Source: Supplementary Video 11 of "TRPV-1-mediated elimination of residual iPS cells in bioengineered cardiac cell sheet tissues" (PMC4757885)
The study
The authors work with human induced pluripotent stem (iPS) cells and with cardiac cells differentiated from them in a bioreactor. They test how culture at 42 °C, or chemical agonists of the ion channel TRPV-1 such as N-oleoyldopamine (OLDA), affects each cell type.

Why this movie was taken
It is the vehicle control (no OLDA) for companion movies of cells given 5 or 0.5 µM OLDA. It shows live iPS cell-derived cardiomyocytes in a dish after 1 day with vehicle. The text calls them cardiomyocytes, but a related figure legend says cardiac cells, so other cell types such as fibroblasts may be present; the exact iPS line is not stated for this movie. Single panel, transmitted light that looks like phase contrast, with no fluorescent marker or label. Original magnification ×10. No scale bar or clock is printed, and the frame interval and real duration are not given. The file has 73 frames, about 43 of them distinct, so some are repeats.

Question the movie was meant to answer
What do these cells look like and do over the recording, after 1 day in vehicle?

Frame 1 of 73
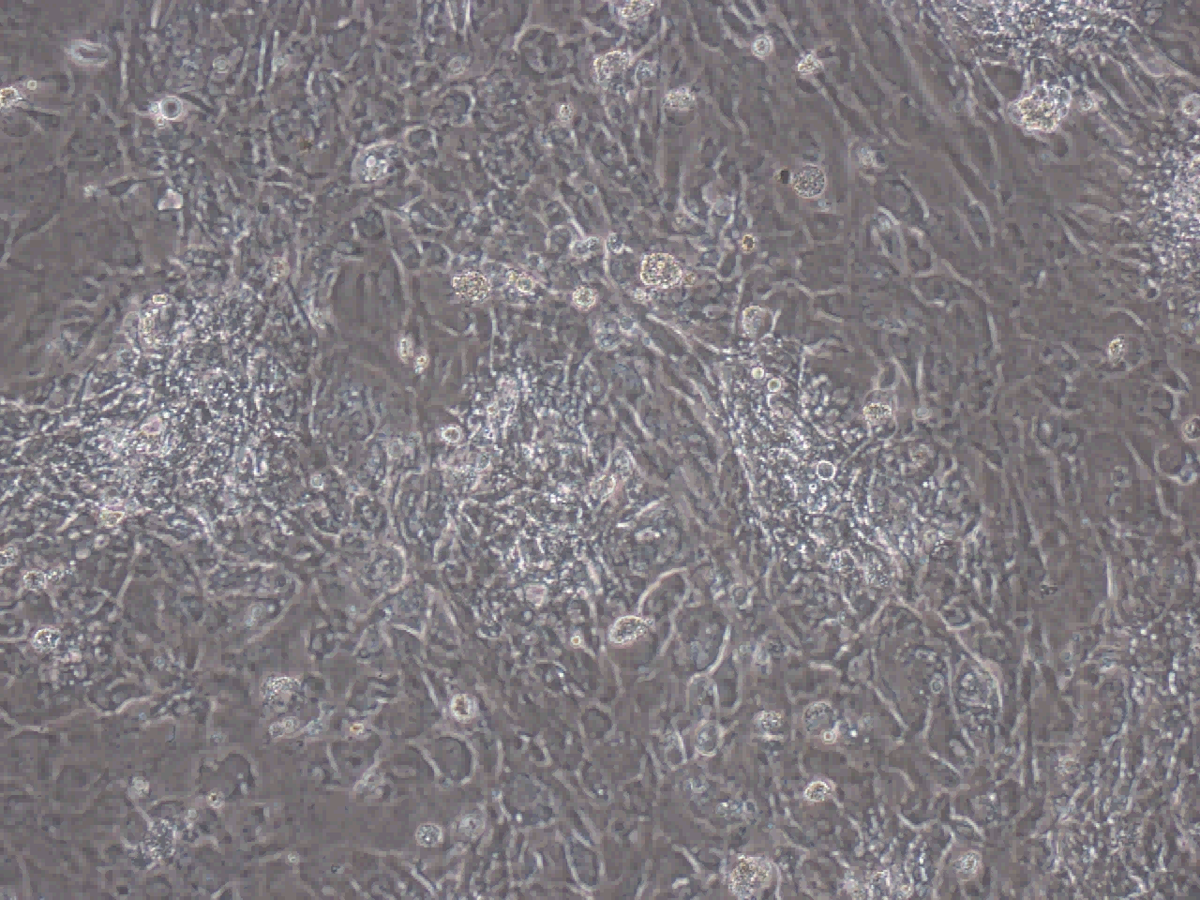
This dish holds a cardiac sheet grown from human iPS cells, living here in vehicle alone as the baseline against which the TRPV-1 agonist OLDA is judged. In cardiomyocytes generally, a spontaneous action potential opens L-type calcium channels, calcium released from the sarcoplasmic reticulum engages the sarcomeres, and gap junctions pass the impulse on, so neighbours shorten together. TRPV-1 is a calcium-permeable cation channel opened by heat or OLDA. Overactivation can overload a cell with calcium and kill it, so the comparison asks which cells tolerate the drug.

After one day in vehicle the sheet is attached and nearly confluent. Elongated cells lie side by side in aligned tracts, which suggests they share tension, while dense granular, refractile patches mark thicker, multilayered regions, probably the cardiomyocyte-rich clusters. The smoother, flatter areas between them could be spread fibroblast-like cells, but without a marker phase contrast cannot assign identity. Scattered rounded, bright, granular bodies sit on the sheet, probably dead or loosely attached cells and small clumps left from bioreactor culture and plating; they are few beside the spread cells, so the layer looks largely intact. A still frame cannot show beating; rhythmic, recoverable displacement of the sheet would.

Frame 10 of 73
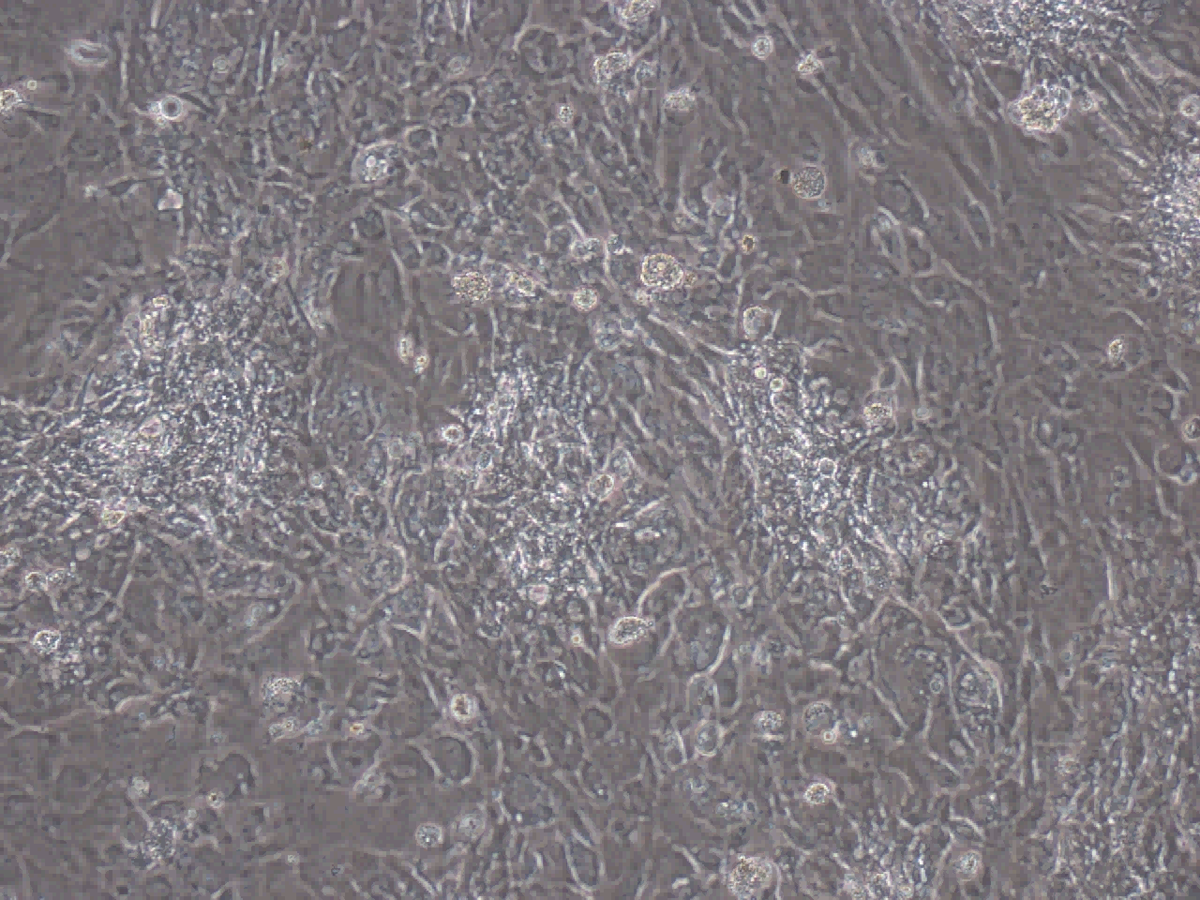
The cardiac sheet begins a contraction here. It lies still until the last step, when every dense granular patch draws in toward its own middle: the left patch, the two central patches, and those at the upper right, right and lower margins. On the right-hand central patch, the paired small bodies near its upper end move away from the aligned tract while the ring-shaped body lower down rises toward them. On the other central patch, the bodies at the tract side, far edge and lower edge all converge. The flatter cells well away from the patches stay put, so this is local force rather than drift of the dish.

Sarcomere shortening after a calcium rise is the best explanation, which supports the guess that the thick patches are rich in cardiomyocytes. Separate patches starting in the same step suggests a shared electrical impulse, although a single step cannot show its route. Return to the original positions is still needed to call it a beat. The stillness beforehand is a real pause, because a loose granular body at the far left margin creeps past fixed cell processes throughout it.

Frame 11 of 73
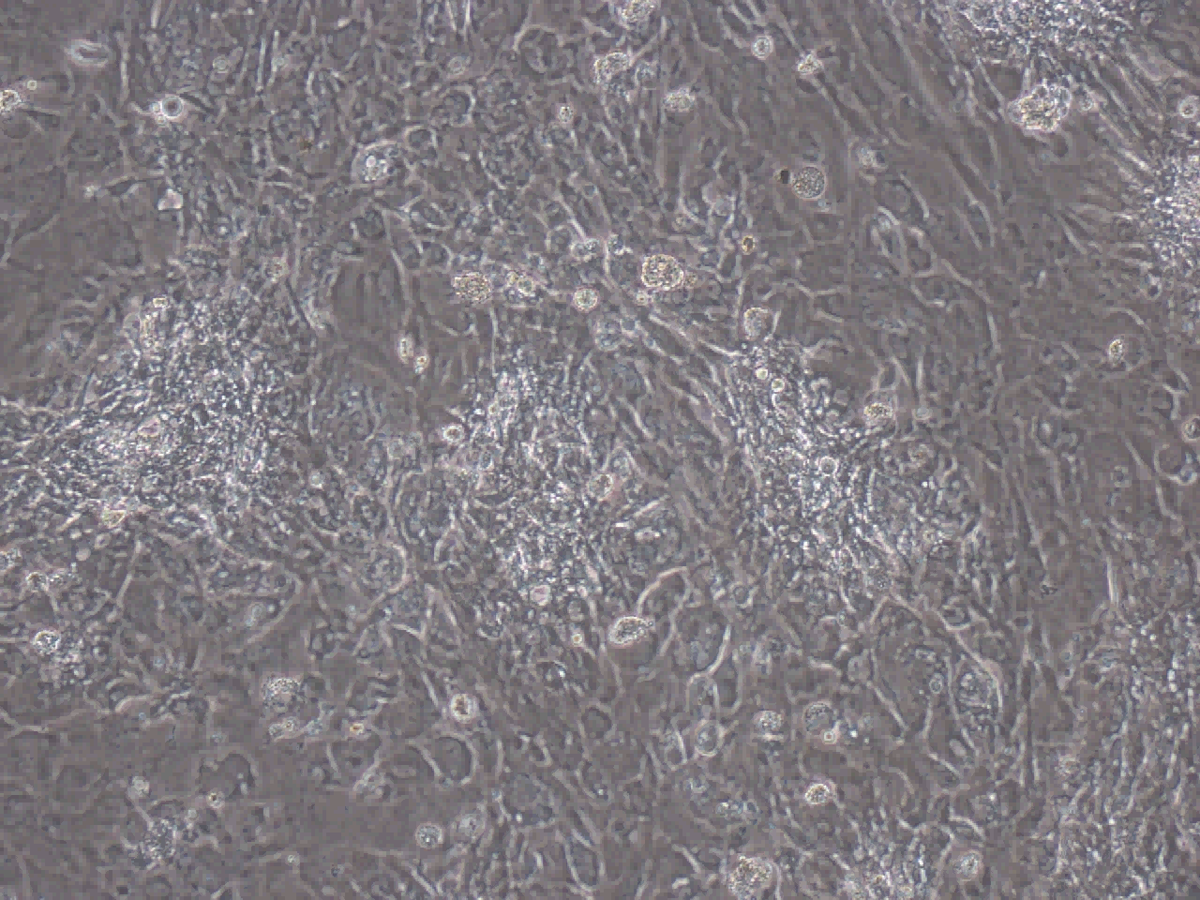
The cardiac sheet goes on contracting and reaches its fullest shortening in this step. The same bodies continue in the directions they took at frame 10: the paired bodies on the right-hand central patch move further from the aligned tract, the ring-shaped body rises further toward them, and the gap between them is now about 4% shorter than at rest. The left patch and the two central patches had already made about three quarters of their shortening one step earlier. The patches at the upper right, right margin and lower right had made only about half, and now catch up.

That difference suggests the outer patches start or shorten a fraction of a frame later. An impulse spreading outward from the left and central region would do this, and so would slower contraction at the edges. In other human iPS cardiomyocyte sheets the order of contraction did not always follow the order of electrical excitation (PMC7511828), so the order alone does not locate a pacemaker. The flat, elongated cells between patches stay almost still; they may be non-contractile, or held firmly to the dish.

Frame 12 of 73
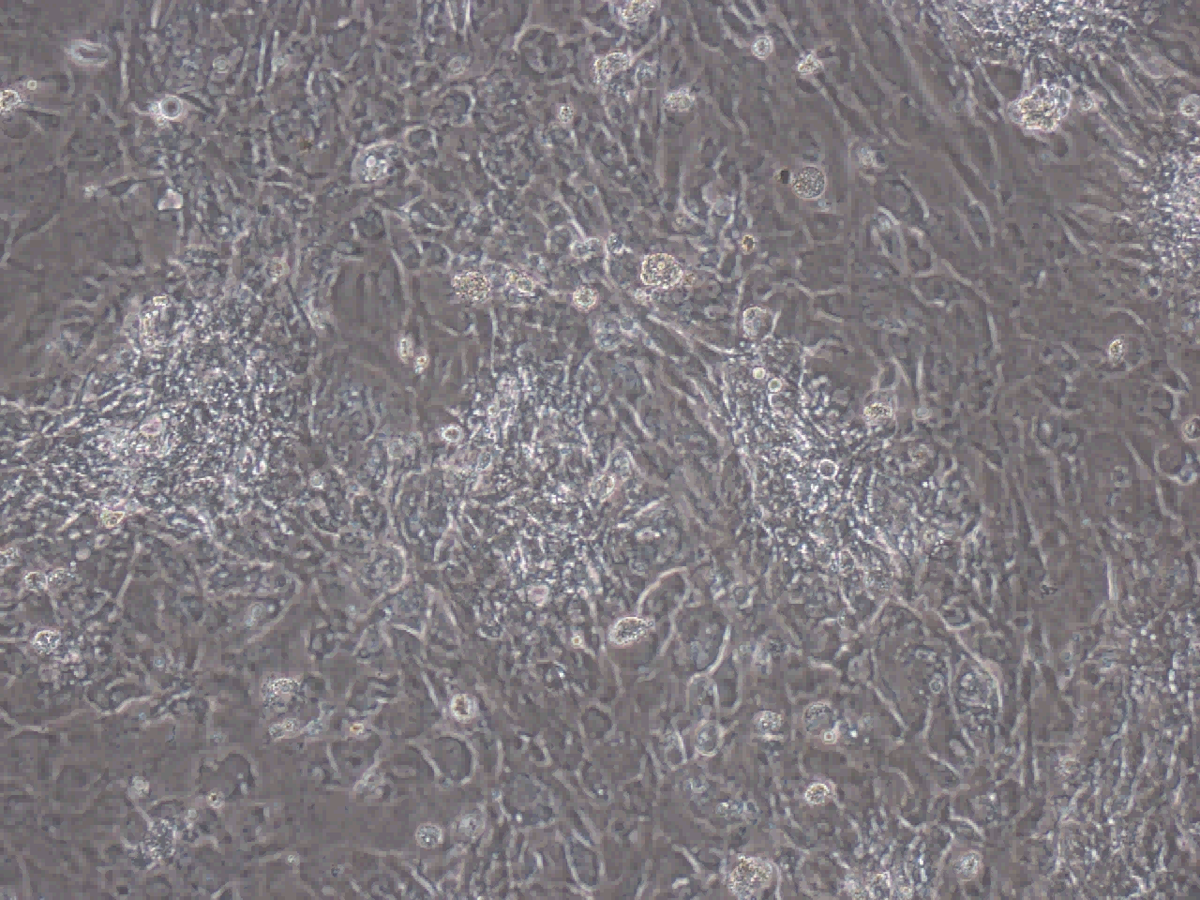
The cardiac sheet relaxes here, and the first beat turns around. All the dense patches open out again, reversing the directions of frames 10 and 11. On the right-hand central patch the paired bodies travel most of the way back toward the aligned tract, while the ring-shaped body sinks away from them, so the gap widens. The left and central patches lose about two thirds of their shortening in this one step. The lower-margin patches, which had contracted late, still keep more than half of theirs.

In cardiomyocytes generally, SERCA and the sodium-calcium exchanger clear calcium, crossbridges detach and stretched tissue recoils; here only the recoil is seen. The return shows that the contraction was recoverable, which makes beating the best reading. The late relaxation of the lower patches fits either later activation or slower calcium removal and recoil. The elongated cells between the central patches hardly move, probably because adhesion to the dish resists the pull.

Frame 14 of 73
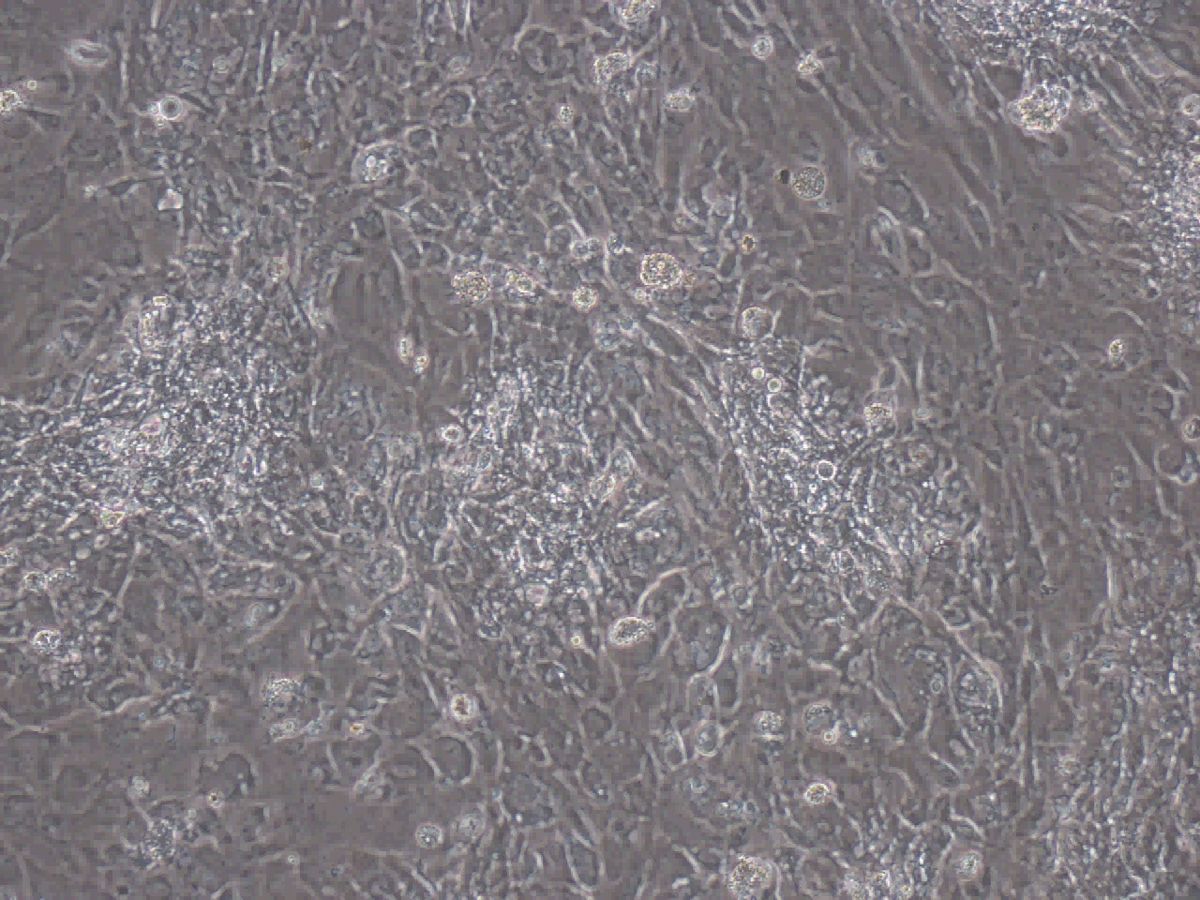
The cardiac sheet finishes relaxing from its first beat. On the right-hand central patch, the paired bodies and the ring-shaped body both ease back toward the aligned tract, and the bodies on the other central patch move outward to match. By this frame the patches keep only about a tenth of their shortening, so nearly all the tissue has returned to where it lay before the beat. The ring and the lower-edge body on the other central patch lag behind the bodies higher up, and the patches along the lower margin are the last to settle. Slower recoil low in the tissue, or slower calcium removal there, could both do this.

The contraction took about two steps and the return about three or four, which is the usual asymmetry of fast activation and slower recovery. The elongated cells between the patches stay in place. At the far left margin, the granular body keeps creeping in one direction past fixed cell processes, at the same pace as before the beat, so it is a loose body being carried or moving by itself, not tissue that beats.

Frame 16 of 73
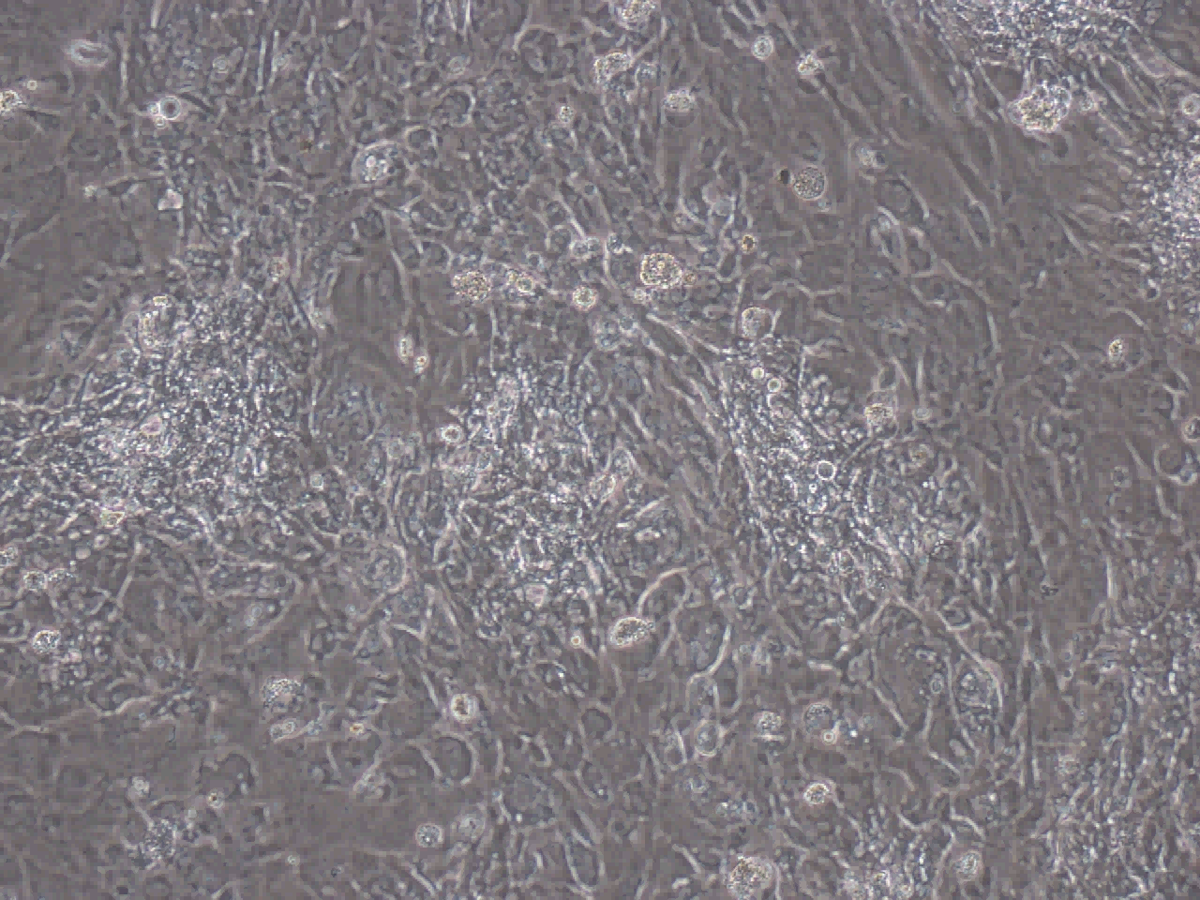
The cardiac sheet is at rest, having recovered fully from its first beat. The paired bodies and the ring-shaped body on the right-hand central patch hold their positions, as do the bodies on the patch beside it, and all now lie almost exactly where they were before the contraction. The tissue is therefore relaxed rather than held near an extreme of the beat. In cardiomyocytes generally, calcium has by then been pumped back into the sarcoplasmic reticulum and the sarcomeres are long again; here that is inferred from the restored positions.

The grain of the thick patches looks different in the last step, but so does that of flat, stationary cells, so image compression explains it. At the far left margin, the granular body keeps creeping the same way while its neighbours stay fixed. That is real movement of a loosely attached cell or clump, and it shows that the surrounding stillness is a true pause.

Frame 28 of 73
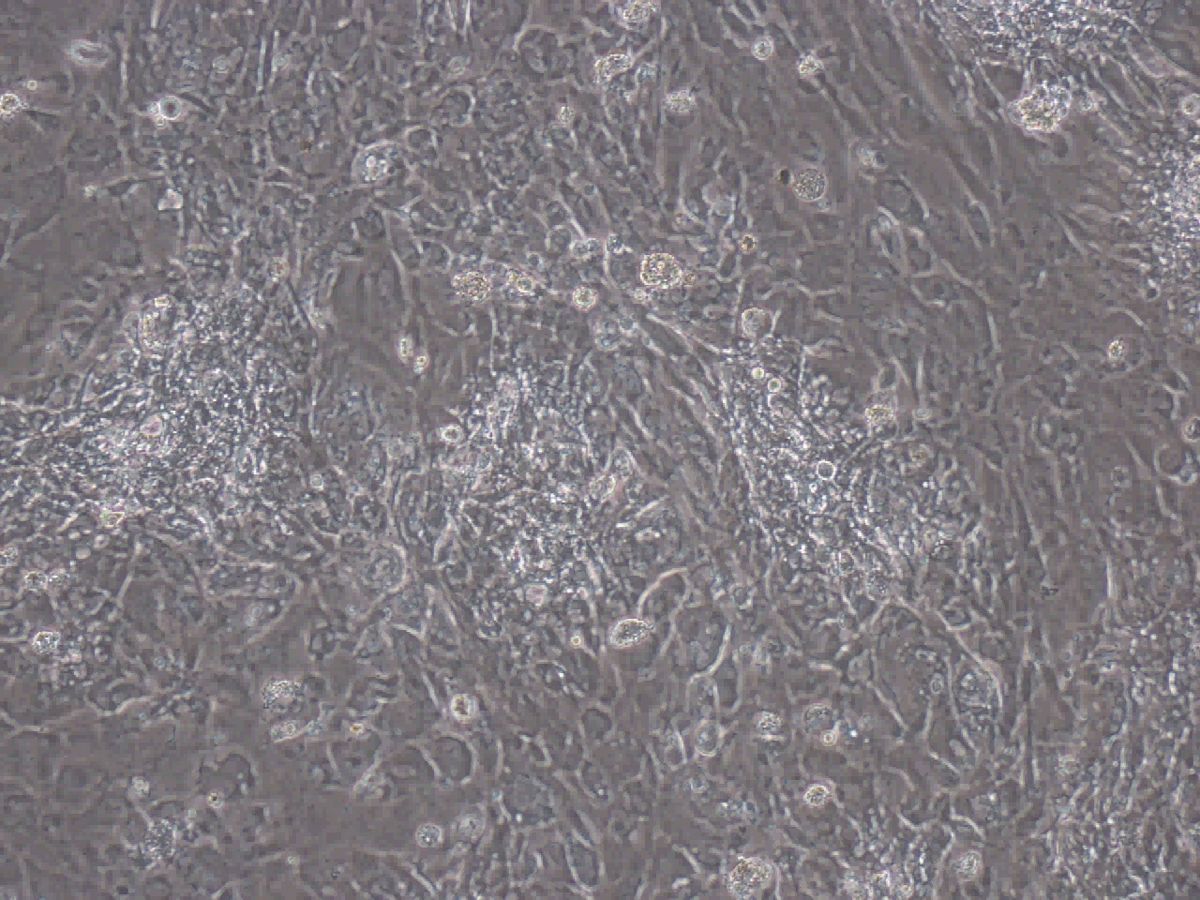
The cardiac sheet stays at rest throughout this interval. The paired and ring-shaped bodies on the right-hand central patch keep their positions, and so do the bodies in the left patch and the other dense patches, so the tissue is relaxed between beats. In cardiomyocytes generally, calcium stays low during such a pause while pacemaking cells drift back toward threshold.

Only loose material moves. The granular body at the far left margin has now crept in one direction by about a quarter of its own width since the recording began, past a small round body and thin cell processes that stay fixed. Several other rounded bodies, including the large one below the central patches, creep the same way more slowly. They are probably weakly attached dead cells or clumps carried by the medium. Their steady movement through the pause shows that time is passing and that the stillness of the patches is not just held frames.

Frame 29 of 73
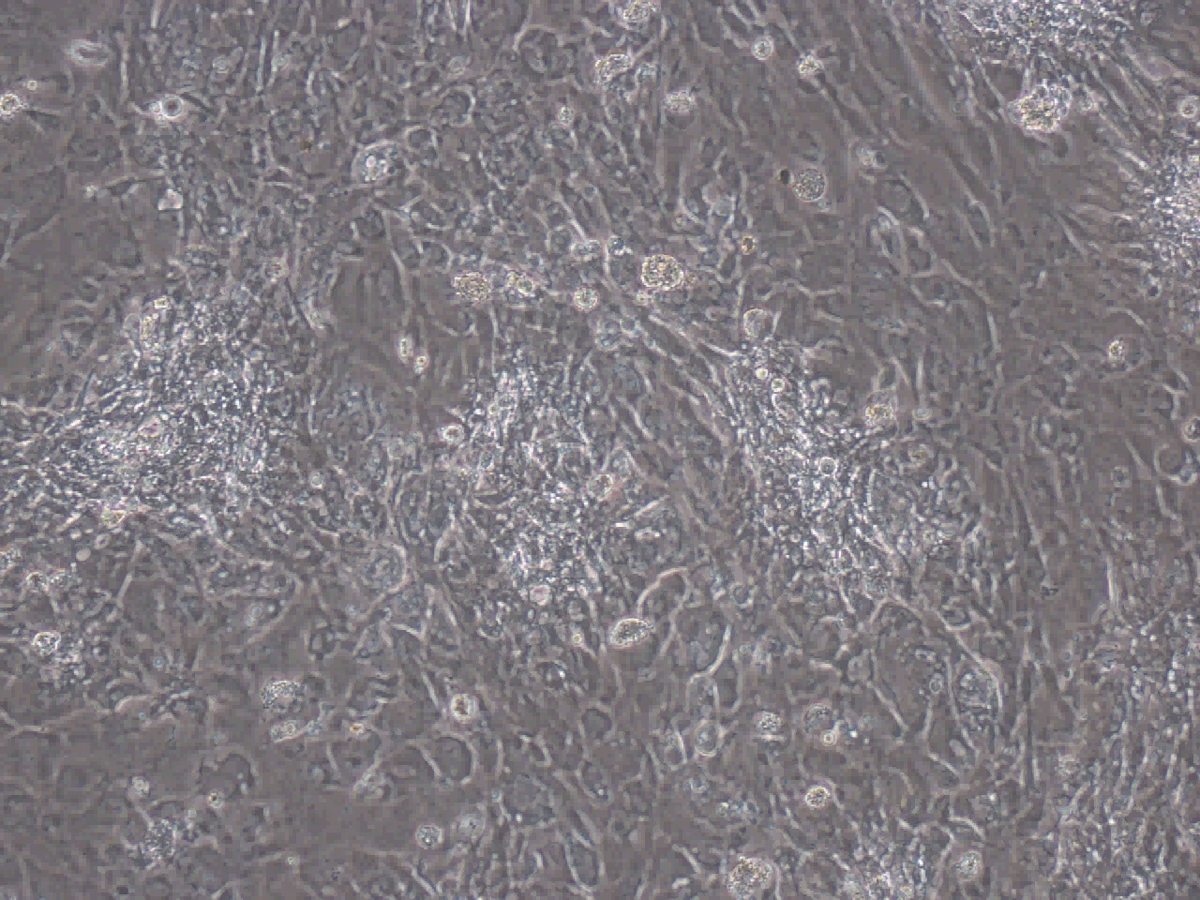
The cardiac sheet contracts for the second time, with all the dense patches shortening in the same step. On the right-hand central patch, the paired bodies move away from the aligned tract while the ring-shaped body rises toward them, narrowing the gap by about 4%. On the other central patch, the body near the tract moves inward, and bodies at the far and lower edges converge on it. The left patch and those at the upper right, right and lower margins draw in as well. The ring loses sharpness, perhaps as the tissue thickens and changes height.

The bodies take the same directions and travel almost as far as in the beat at frames 10 and 11, which is what calcium-triggered sarcomere shortening in the same cells would give. Flat cells between the patches stay still, so this is not drift. Separate patches shortening together suggests an impulse passed through gap junctions. Here all of them reach nearly full shortening within one step, so any conduction delay is too short to see.

